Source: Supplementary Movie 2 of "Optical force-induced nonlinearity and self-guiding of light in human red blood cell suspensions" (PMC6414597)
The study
The authors send a continuous laser beam through suspensions of human red blood cells in isotonic, hypotonic or hypertonic buffer and study how the light propagates. In separate microscope experiments they examine the optical forces that a focused laser beam exerts on the cells.

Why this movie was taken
It is one of a set comparing cells in the three buffers, two laser wavelengths (532 and 960 nm) and two objectives. By its place in the list, this one shows washed donor cells in isotonic buffer (PBS, 8.2 mg/mL NaCl) with a 532 nm beam, 100 mW, through a 100x oil objective (NA 1.3). Isotonic cells are normally biconcave discs about 8 µm across. Single panel, greyscale CCD camera, with no fluorescent marker described. The supplement says the beam position is marked by a circle, but none is evident in the first and last frames. Frame interval, laser on-time and scale bar are not given; the file has 469 frames. The small dark specks are not identified.

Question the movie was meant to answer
How, if at all, do red blood cells in isotonic buffer move or change when exposed to a focused 532 nm beam?

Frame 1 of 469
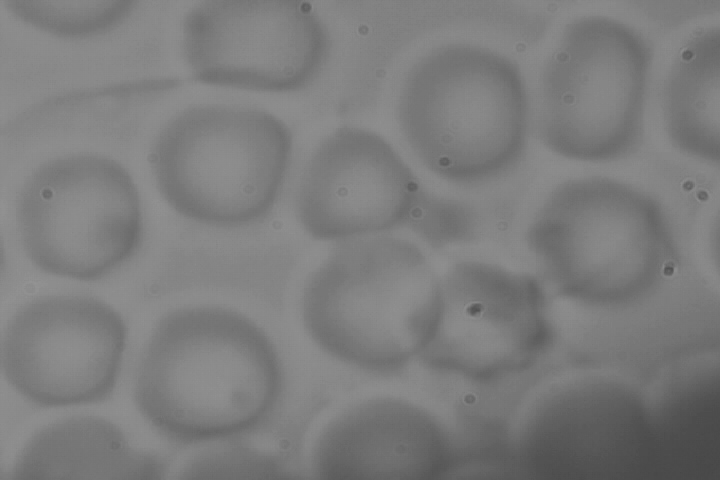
These are washed human red blood cells in isotonic buffer, where salt balances the cytoplasm and little net water should cross the membrane. Without a nucleus or organelles, each cell is essentially a bag of concentrated haemoglobin, its lipid bilayer anchored to an elastic spectrin-actin network. Surplus membrane area lets it take up a biconcave disc and deform easily. Most cells here show that state: paler, thinner centres inside thicker, darker rims, with contrast coming from refraction and probably some absorption by haemoglobin. Several outlines are flattened or angular, probably from contact with neighbours or the glass.

One cell near the middle has a scalloped, bumpy margin and partly overlaps a smoother neighbour, suggesting early crenation, which washing, glass contact or ATP loss can cause. A thin strand reaches the corner of an upper cell; it could be a membrane tether or a fibre. Darker, blurred cells at the lower edge probably lie at another depth or are stacked.

The focused 532 nm beam tests two effects: haemoglobin's higher refractive index should draw cells toward the focus, while its strong green absorption could heat and damage them. No response can be judged yet, and the beam's position and on-state are not evident.

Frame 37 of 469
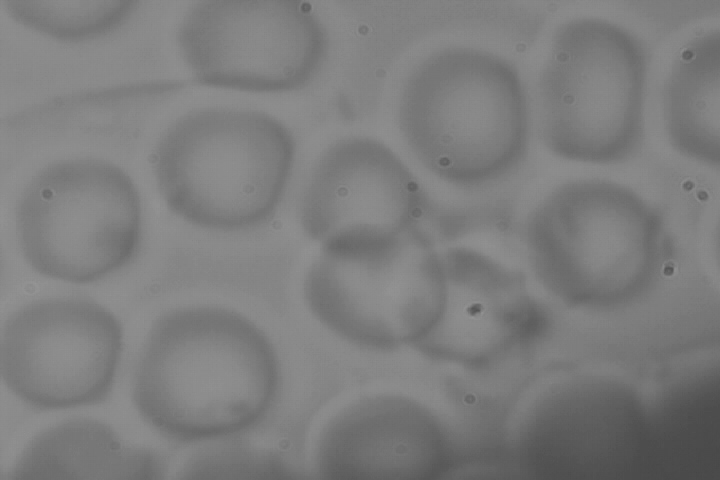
The three cells at the centre are being drawn together. The smooth middle cell shifts toward its upper neighbour, which moves slightly to meet it. Their rims, merely touching at first, begin to overlap around frame 19, and the shared dark crescent then widens, as expected where light crosses two layers of haemoglobin. The crenated cell moves the same way while its paler area enlarges and dark material gathers at its far margin, suggesting that it is tilting or refolding rather than swelling.

Most other cells shift only slightly, so shared flow explains this poorly; the specks stay fixed while cells slide beneath them, so they probably lie on the optics and serve as a reference. Opposed movement toward one region fits an optical gradient force pulling on haemoglobin-rich cytoplasm, although adhesion or local heating flow remains possible. The cells stay dark-rimmed, giving no sign of haemolysis.

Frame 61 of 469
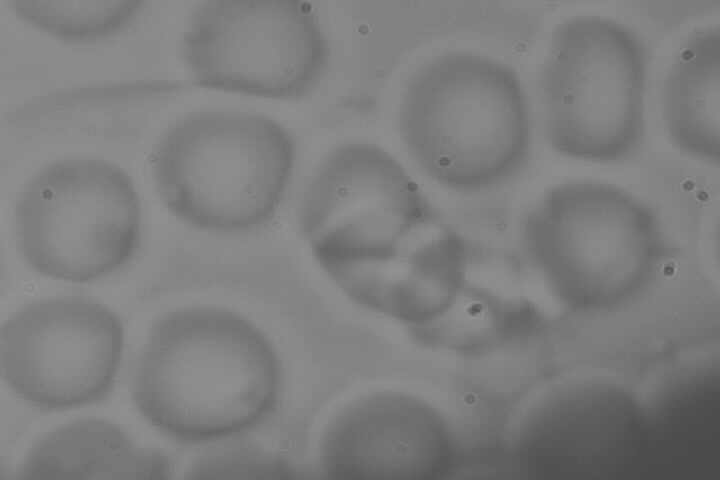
The three central cells are being packed into a stack rather than merely pressed together. The middle cell slides further across its upper neighbour, its leading margin now visible as a pale arc inside that cell, while the upper cell shifts slightly to meet it. The middle cell also moves toward the crenated cell, more quickly after about frame 53, and the dark patch where those two overlap grows. Its reduced exposed area therefore reflects overlap and probably some tilting, not clear shrinkage.

The crenated cell thins along its upper side and lies in irregular folds, as a compliant spectrin-supported membrane could when pulled or squeezed. Convergence from several sides still favours optical trapping near the shared overlap, with adhesion possibly holding the contacts. A few outer cells also drift slightly, and two have bumpier margins, so background flow and crenation unrelated to the beam may contribute. No cell visibly lyses.

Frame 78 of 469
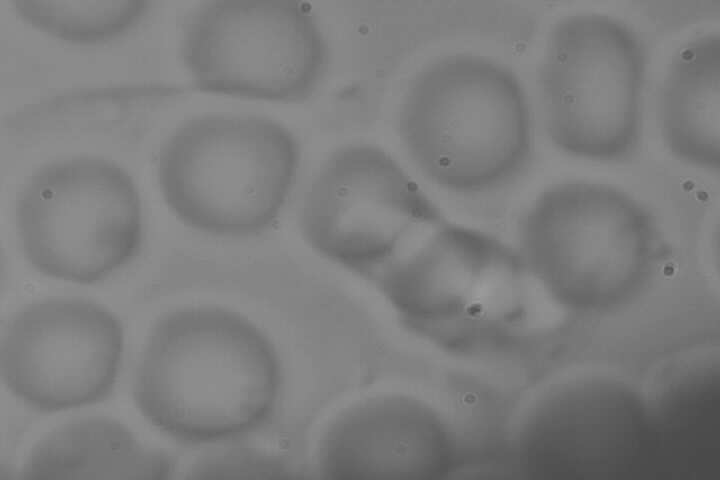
The three central cells are settling from an irregular pile into an oblique, overlapping row. The upper cell barely moves while the middle and crenated cells reshape against each other: the compact dark overlap between them elongates, and a pale arc beside it straightens into a band. By about frame 72 their upper margins form a nearly continuous edge, and the dark material at the crenated cell's far end has thinned out. Tilting and refolding of haemoglobin-filled discs would explain this without volume loss.

The row resembles a short rouleau, but washing should remove the plasma proteins such as fibrinogen that normally bridge rouleaux (PMC5554189), so optical force probably holds it, perhaps with some adhesion. In other trapping work, red cells often turn edge-on along the beam; that may be starting here.

Of the two bumpy outer cells, the strand-bearing cell has smoothed, so its bump was probably transient deformation or tilt, but the right-hand neighbour keeps a protrusion on the margin facing away from the cluster. No cell visibly lyses.

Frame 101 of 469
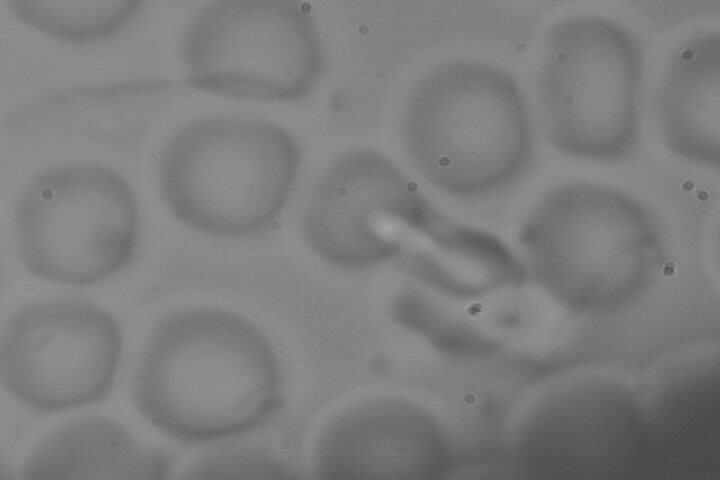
The middle cell is folding or turning edge-on, and the stack is loosening on one side. Its broad face narrows into an elongated body with two dark margins flanking a pale trough. From about frame 89, separate pale patches lengthen and join into one strip that ends in a bright spot over the upper cell. A flexible spectrin-supported disc could do this as it aligns with the beam, strengthening the earlier hint of reorientation. The bright spot may be light focused by the curved cell, or the beam region itself; the frames cannot distinguish these.

The crenated cell separates from the middle cell as a gap opens between them, leaving a thick dark edge beside a broad pale area. My earlier picture of all three cells being held as one row therefore no longer fits: the trap probably holds mainly the middle cell against the upper one. The upper cell hardly moves but looks rounder and more uniform. The crenated cell's pale region could be thin or tilted; haemoglobin loss is not evident.

Away from the cluster, a small dark dimple appears on the right-hand neighbour's near side by frame 84. From about frame 82 a line continuous with the strand shows through the strand-bearing cell, so the strand probably crosses that cell as a separate fibre.

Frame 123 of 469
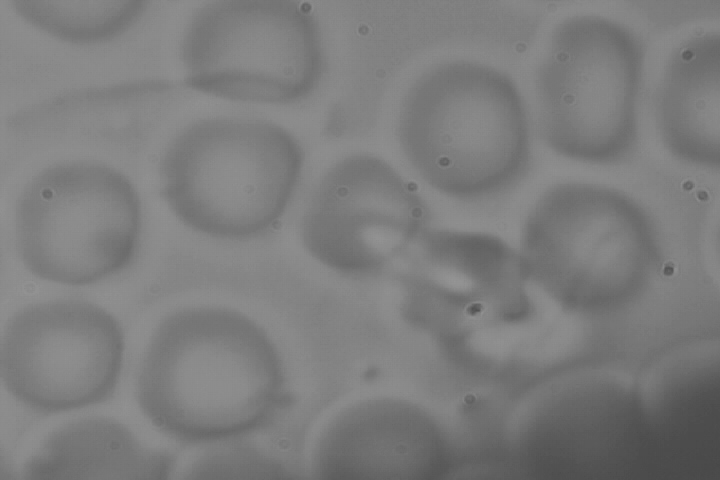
The crenated cell is folding back onto the middle cell, so the separation I described was temporary. From about frame 108 the gap between them narrows. By frame 119 the middle cell's lower dark margin has merged with the crenated cell's near edge, and a dark lobe joins them beside the crenated cell's pale region. These are probably overlapping haemoglobin layers or folds; true membrane fusion is unlikely and cannot be judged here.

The middle cell's edge-on profile is also breaking up. Its pale trough splits from the bright spot and shortens, while the bridge to the upper cell thins, suggesting that it is tilting or withdrawing from that overlap. The spot fades and broadens as the cells reshape, which favours light focused by their curvature over a steady view of the beam.

The right-hand neighbour loses its dimple, and from about frame 112 a fine line forms across its pale centre, probably a shallow crease or something thin lying against the cell. Elsewhere there is only slight drift, so the strongest reshaping still fits a local optical force, but the cells have no stable trapped orientation. No lysis is evident.

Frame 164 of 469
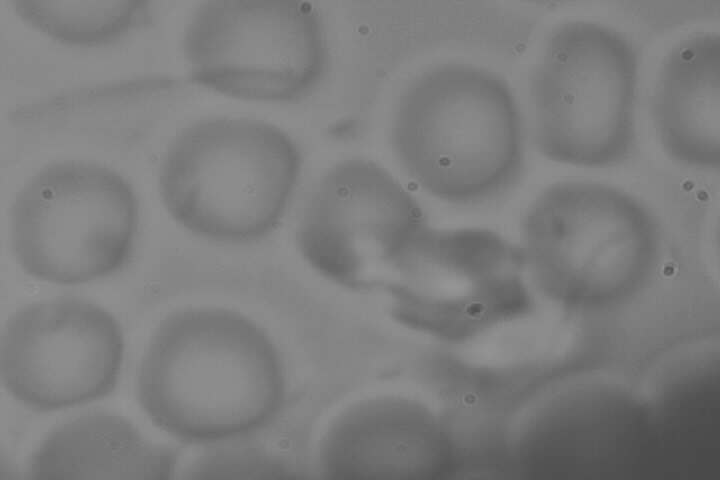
The middle and upper cells are engaging again, so the withdrawal I suggested at frame 123 was only partial and temporary. From about frame 137 the middle cell's pale trough lengthens toward the upper cell, and by frame 164 it runs into a pale notch in that cell's lower margin. The upper cell, until now fairly passive, elongates toward the contact and darkens beside it. Both spectrin-supported membranes are probably being pulled or pressed into one shared fold, by optical force, adhesion or both.

The middle cell gathers into a compact, angular body, with thick dark bands flanking the trough, consistent with folded layers of haemoglobin-rich cytoplasm. The crenated cell stays pale while its far rim blurs, suggesting that it is tilting or moving out of focus; haemoglobin loss cannot be excluded for this cell.

The right-hand neighbour's dark dimple facing the cluster returns from about frame 137, first as a streak and then as a spot, while the fine line across its centre persists; a dimple that comes and goes is probably a reversible membrane bend. A bump on a distant cell smooths, so not all membrane changes need the beam. No cell visibly bursts.

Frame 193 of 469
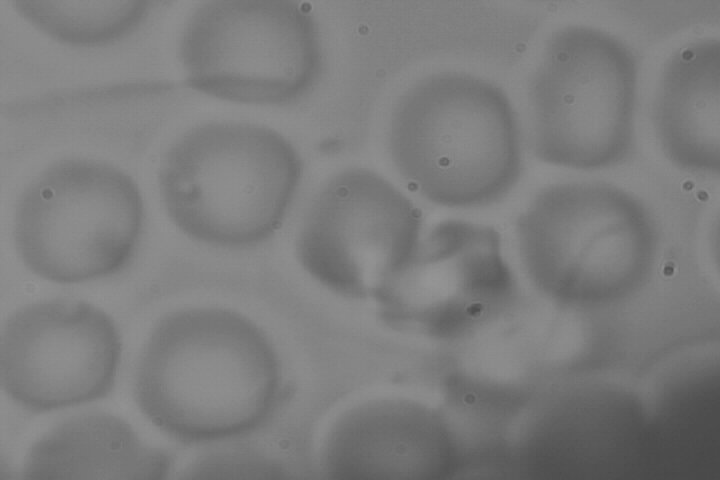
The middle cell is opening out of its compact fold into an irregular cup. Its pale trough gradually rounds into a broad patch, and after about frame 183 its upper dark band thins into a curved flap while a thick dark lobe remains on the far side. A disc with surplus membrane could do this without changing volume, as its haemoglobin-rich cytoplasm shifts into the folds.

The middle cell also draws away from the right-hand neighbour, whose facing dimple is gone by about frame 174, so that dimple was a transient deformation. The upper cell stays attached but tapers to a bright point, so the broad shared fold I suggested has narrowed to a small contact, held by adhesion, optical force or both.

The crenated cell's pale area spreads and its boundary with the middle cell blurs. Tilt or defocus could explain this, though haemoglobin loss remains possible. A small pit sharpens and then softens in a cell left of the cluster, probably independently of the beam.

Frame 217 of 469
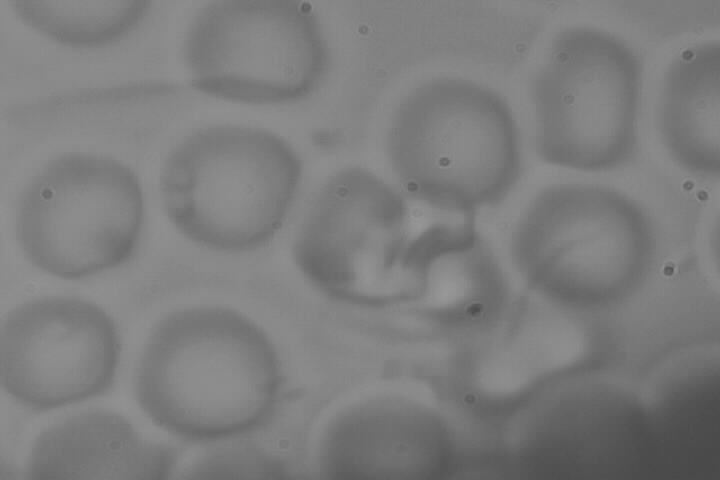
The middle cell is refolding and being packed back against the upper cell, so the small contact I described at frame 193 has broadened again. The change is quickest between about frames 197 and 205: the middle cell's cup breaks up, a rounded pale patch forms under a thick, arched fold, and its lower margin joins the upper cell's into one nearly continuous edge. The upper cell's bright point spreads into a pale, streaked area, probably where the thin parts of both cells overlap; fusion is not shown.

The middle cell's upper flap pales and reaches the round cell above, with a narrow dark link by frame 217, so a fourth cell may be joining through adhesion or optical pulling. The pale patch could be focused light or thin cytoplasm.

The crenated cell's lower rim sharpens again, favouring tilt or defocus over lysis. The fine line in the right-hand neighbour's centre now runs on past its rim toward the crenated cell, so it may be a thin fibre or tether touching both cells rather than only a crease. The left cell's pit becomes several small indentations, showing that local membrane deformation also occurs away from the cluster.

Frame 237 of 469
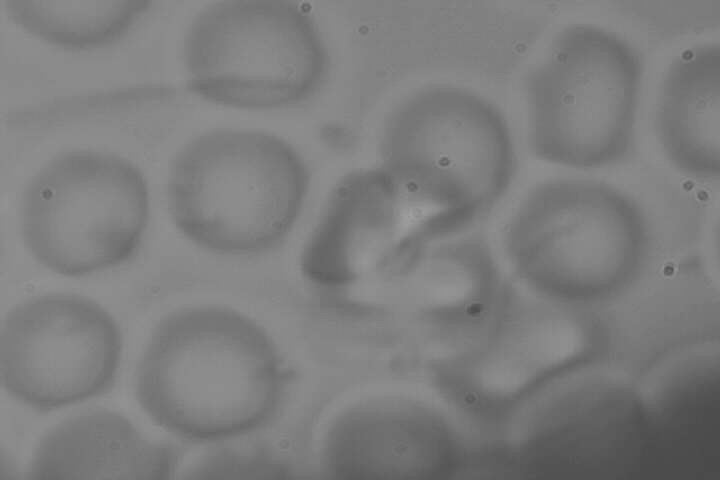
The round cell above is now drawn into the cluster, supporting my guess that a fourth cell was joining. It moves toward the middle cell, and from about frame 227 its lower rim slides over the middle cell's folded flap. The narrow link disappears into this overlap, and the flap becomes a slanting dark band along that rim.

The upper cell, meanwhile, narrows and gathers a thick dark margin on its outer side, probably tilting edge-on or folding as haemoglobin-rich cytoplasm shifts. The continuous lower edge it shared with the middle cell breaks up after about frame 224, and their pale areas run together; tilt or defocus explains this without fusion. A brief bright spot in the upper cell around frames 224–227 is probably focused light.

Cells on both sides also creep slightly inward. A gradient force acts only near the focus, so heating-driven flow may contribute. The left cell's pits largely smooth, and no cell visibly bursts.

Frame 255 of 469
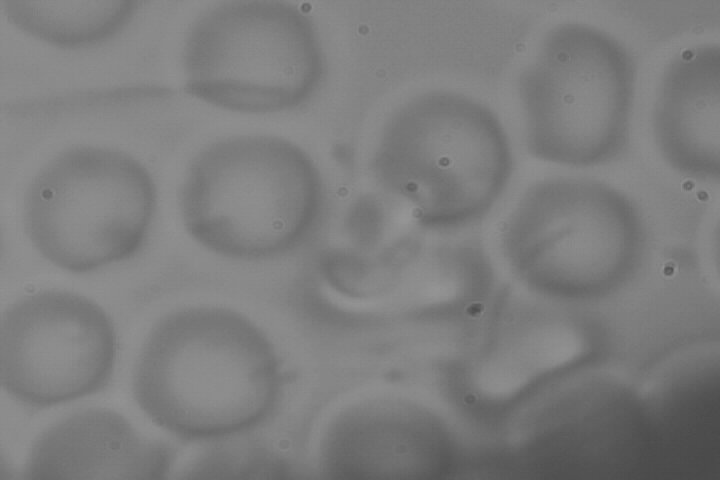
The upper cell abruptly loses its well-defined outline, the sharpest change so far. It first closes into a compact, elongated ring around a pale trough that points toward the round cell, consistent with a disc tilting or folding. After about frame 249 its long dark side fades within a few frames, leaving an isolated dark patch, a faint lower lobe and a bright arc beside the middle cell. Neighbouring cells stay similarly sharp, so a general focus shift cannot explain this. The cell is probably being turned or carried along the beam axis, where radiation pressure can act; rapid haemoglobin loss through a damaged membrane is also possible, but the remaining dark patches do not establish lysis.

From about frame 245, outer cells on both sides of the cluster also move inward together, the fastest shared inward motion so far, although each moves only a few tenths of a micrometre; a cell to the lower left stays put. Some lie well over a cell diameter away, beyond the usual reach of a gradient force. The fluid is therefore probably drawn in, perhaps by the upper cell's displacement or by heating.

The round cell edges further toward the cluster, and the slanting flap beneath it is replaced by a curved dark lower margin as the bright gap closes.

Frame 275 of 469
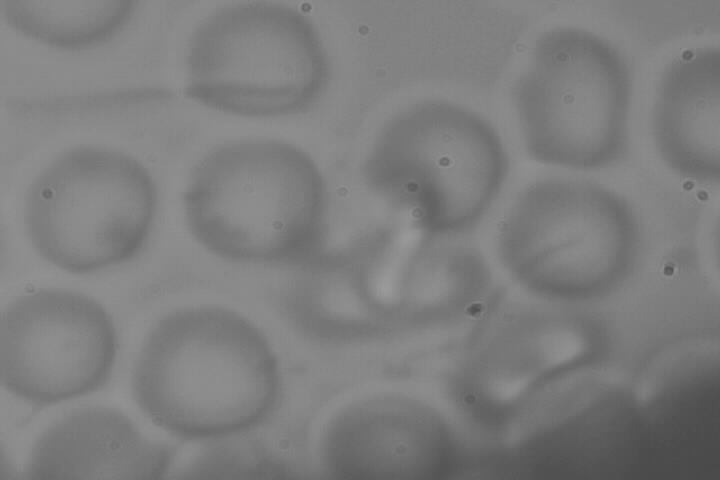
The cluster is reorganising around one narrow, pale channel. The upper cell's dark patch breaks up by about frame 258 as two pale bands form an inverted V; by frame 268 these give way to a single strip from the round cell into the middle cell, which then narrows and brightens. Compact lobes with paler centres lie on either side, probably folded or tilted parts of the middle and upper cells, though their boundaries can no longer be assigned securely. The strip may be a thin gap or fold focusing light.

Where the strip meets it, the round cell's margin turns inward as a dark, curled fold, showing local bending of its spectrin-supported membrane. The left neighbour stretches toward the cluster and its near edge appears to touch it, so recruitment continues.

The reappearing lobes make tilting or axial displacement likelier than the upper cell's lysis. The crenated cell's pale area also narrows as grey material returns, arguing against progressive haemoglobin loss there.

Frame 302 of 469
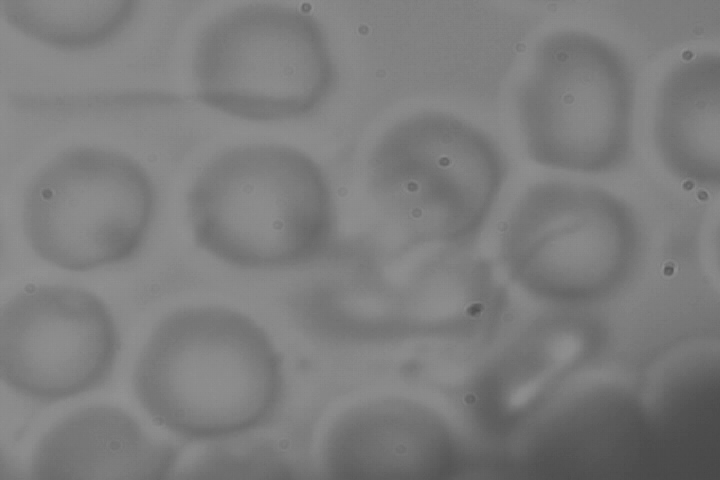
The round cell is unrolling its curled fold and merging optically with the cluster. From about frame 284 the narrow pale strip shortens and fades, gone by frame 293, while the dark fold becomes a broad diagonal band across the round cell and its margin facing the cluster dissolves. Its opposite rim stays visible, so this cell is probably tilting or dipping under the others, a reversible bend of its spectrin-supported membrane; lysis is not shown. The strip vanished as the fold opened, supporting light focused by curved cells.

Beneath it, the middle and upper cells' separate lobes flatten into one wide, shallow cup with a continuous dark lower margin, probably overlapped discs seen obliquely.

The crenated cell, now folded beside the dark stack, narrows around a bright central trough as if turning edge-on. Its broad pale area shrinks to two bright ends that join as a dumbbell by about frame 287, so the bright trough replaces a face that looked empty, which argues against its haemoglobin having been lost. A small dark body sharpens below the cluster, possibly a shed vesicle or debris coming into focus. The left neighbour and the strand-bearing cell still creep inward, consistent with weak flow.

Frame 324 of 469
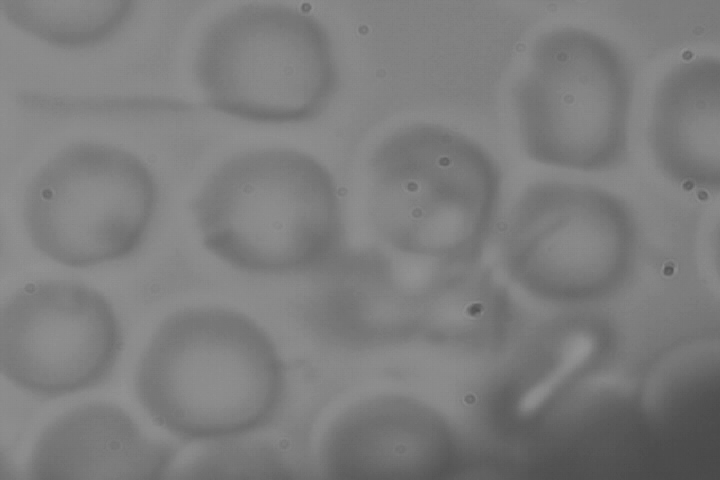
The round cell is resealing its outline rather than being swallowed by the cluster. From about frame 317 a curved lower margin reappears around a pale patch, and by frame 324 the rim facing the cluster is nearly complete, while its opposite rim has edged toward the cluster. This supports reversible tilting or folding of an intact disc, with the cell still being drawn in.

Beneath it, the middle and upper cells' shared cup dissolves into diffuse grey lobes as its dark lower margin blurs and breaks up. Nearby cells keep their sharpness, so these two are probably tilting or moving along the beam axis; haemoglobin loss from them cannot be excluded.

The folded cell beside the dark stack turns further edge-on, its trough tightening into a continuous bright rod. The left neighbour keeps creeping inward while a dark fold sharpens on its trailing rim, perhaps where adhesion to the glass resists the pull. The small dark body fades by about frame 313, so it probably drifted out of focus.

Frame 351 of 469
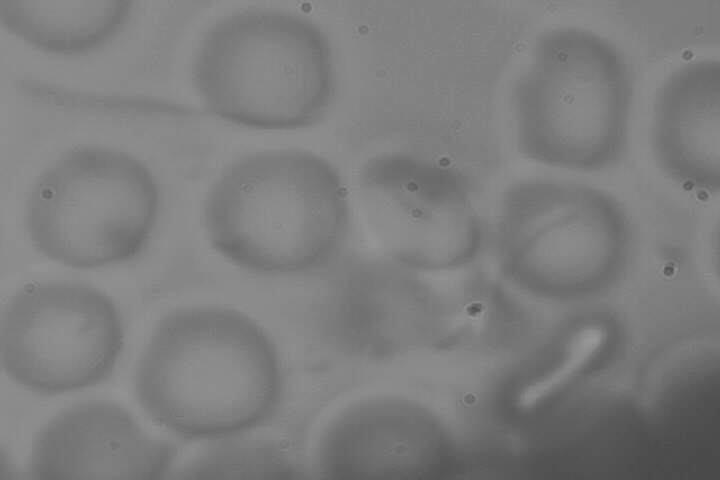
The round cell is now being tipped and drawn down into the trap region, much as the upper cell was before it lost its outline. Its far rim moves toward the cluster and its visible area narrows. After about frame 342 this quickens: the rim beside the right-hand neighbour thins and retreats, and dark material gathers on the side away from the cluster. Tilting or folding of an intact disc would concentrate haemoglobin-rich layers there, and the still-smooth lower margin argues against rupture.

The middle and upper cells blur further into a diffuse grey mass, probably displaced along the beam axis, although haemoglobin loss remains possible. The edge-on cell keeps its bright trough, a comparatively stable orientation.

The right-hand neighbour edges inward as its crease widens into a pale, curved fold. The left neighbour also advances, its trailing rim rounding and its dark fold travelling with it, so firm adhesion at that fold now seems unlikely. The strand bends as its cell creeps inward, showing that it is flexible.

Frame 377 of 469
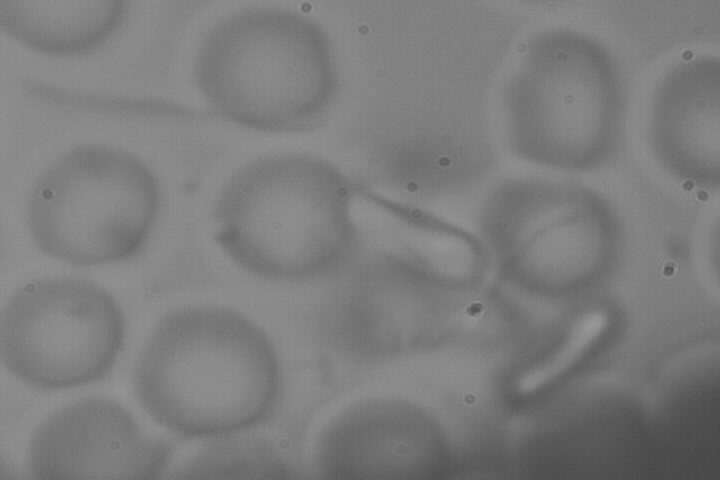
The round cell is folding into a steep, edge-on profile as it is drawn into the trap. The dark material on its far side thins and sharpens, fastest between about frames 360 and 368, into a narrow band reaching the left neighbour. Its lower margin meanwhile fades into the blurred cluster, leaving a pale trough. A sheet of spectrin-supported membrane and haemoglobin seen on edge would look like this, without volume loss. A diffuse shadow separates behind the band; it may be an out-of-focus part of this cell or another cell at a different depth, and does not establish haemoglobin release.

The right-hand neighbour moves in beside the fold, and the cell above it follows by about the same distance, roughly 0.4 µm, although it lies further from the cluster. A force confined to the focus should weaken with distance, so this again suggests flow. The left neighbour also advances, but its trailing fold sharpens into a small knob that barely moves relative to the fixed specks. I dismissed adhesion there too readily at frame 351; a local attachment may be resisting the pull.

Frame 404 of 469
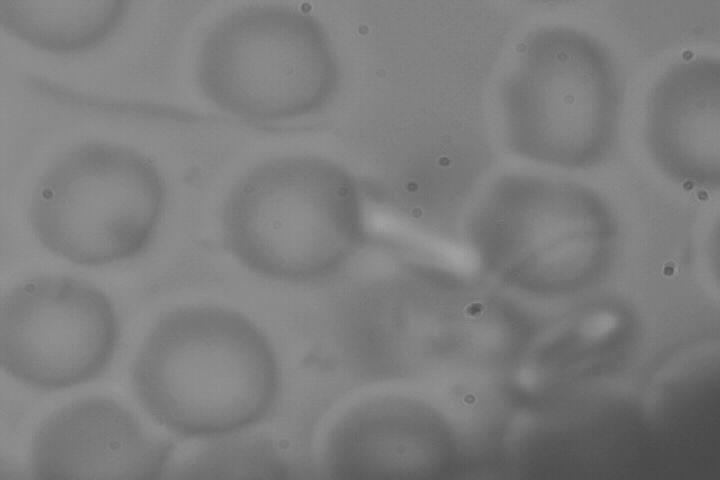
The round cell completes its turn to edge-on, becoming a compact bar wedged between the left and right-hand neighbours. By about frame 386 its dark upper band has thinned and its pale trough has brightened into a straight rod. The rod is probably the upright, haemoglobin-rich disc guiding light along its depth, so the "trough" need not be empty space. This matches the orientation expected in a single-beam trap, where optical torque turns the disc's plane parallel to the beam (PMC9867239).

The folded cell beside the dark stack does the opposite: from about frame 391 its rod splits into two bright ends with grey folds between, so it is tilting or refolding, and the stable orientation I described at frame 351 did not last.

Both neighbours still close in. The left one's trailing knob draws out into a short, thin stalk by about frame 397; by frame 404 the rim has rounded and only a faint remnant lies behind it, as if an attachment or tether had released, though passing debris could look similar. Faint ring-like lobes return in the blurred mass, favouring displaced, intact cells over lysis. The strand now runs past its cell's rim, supporting a separate fibre.

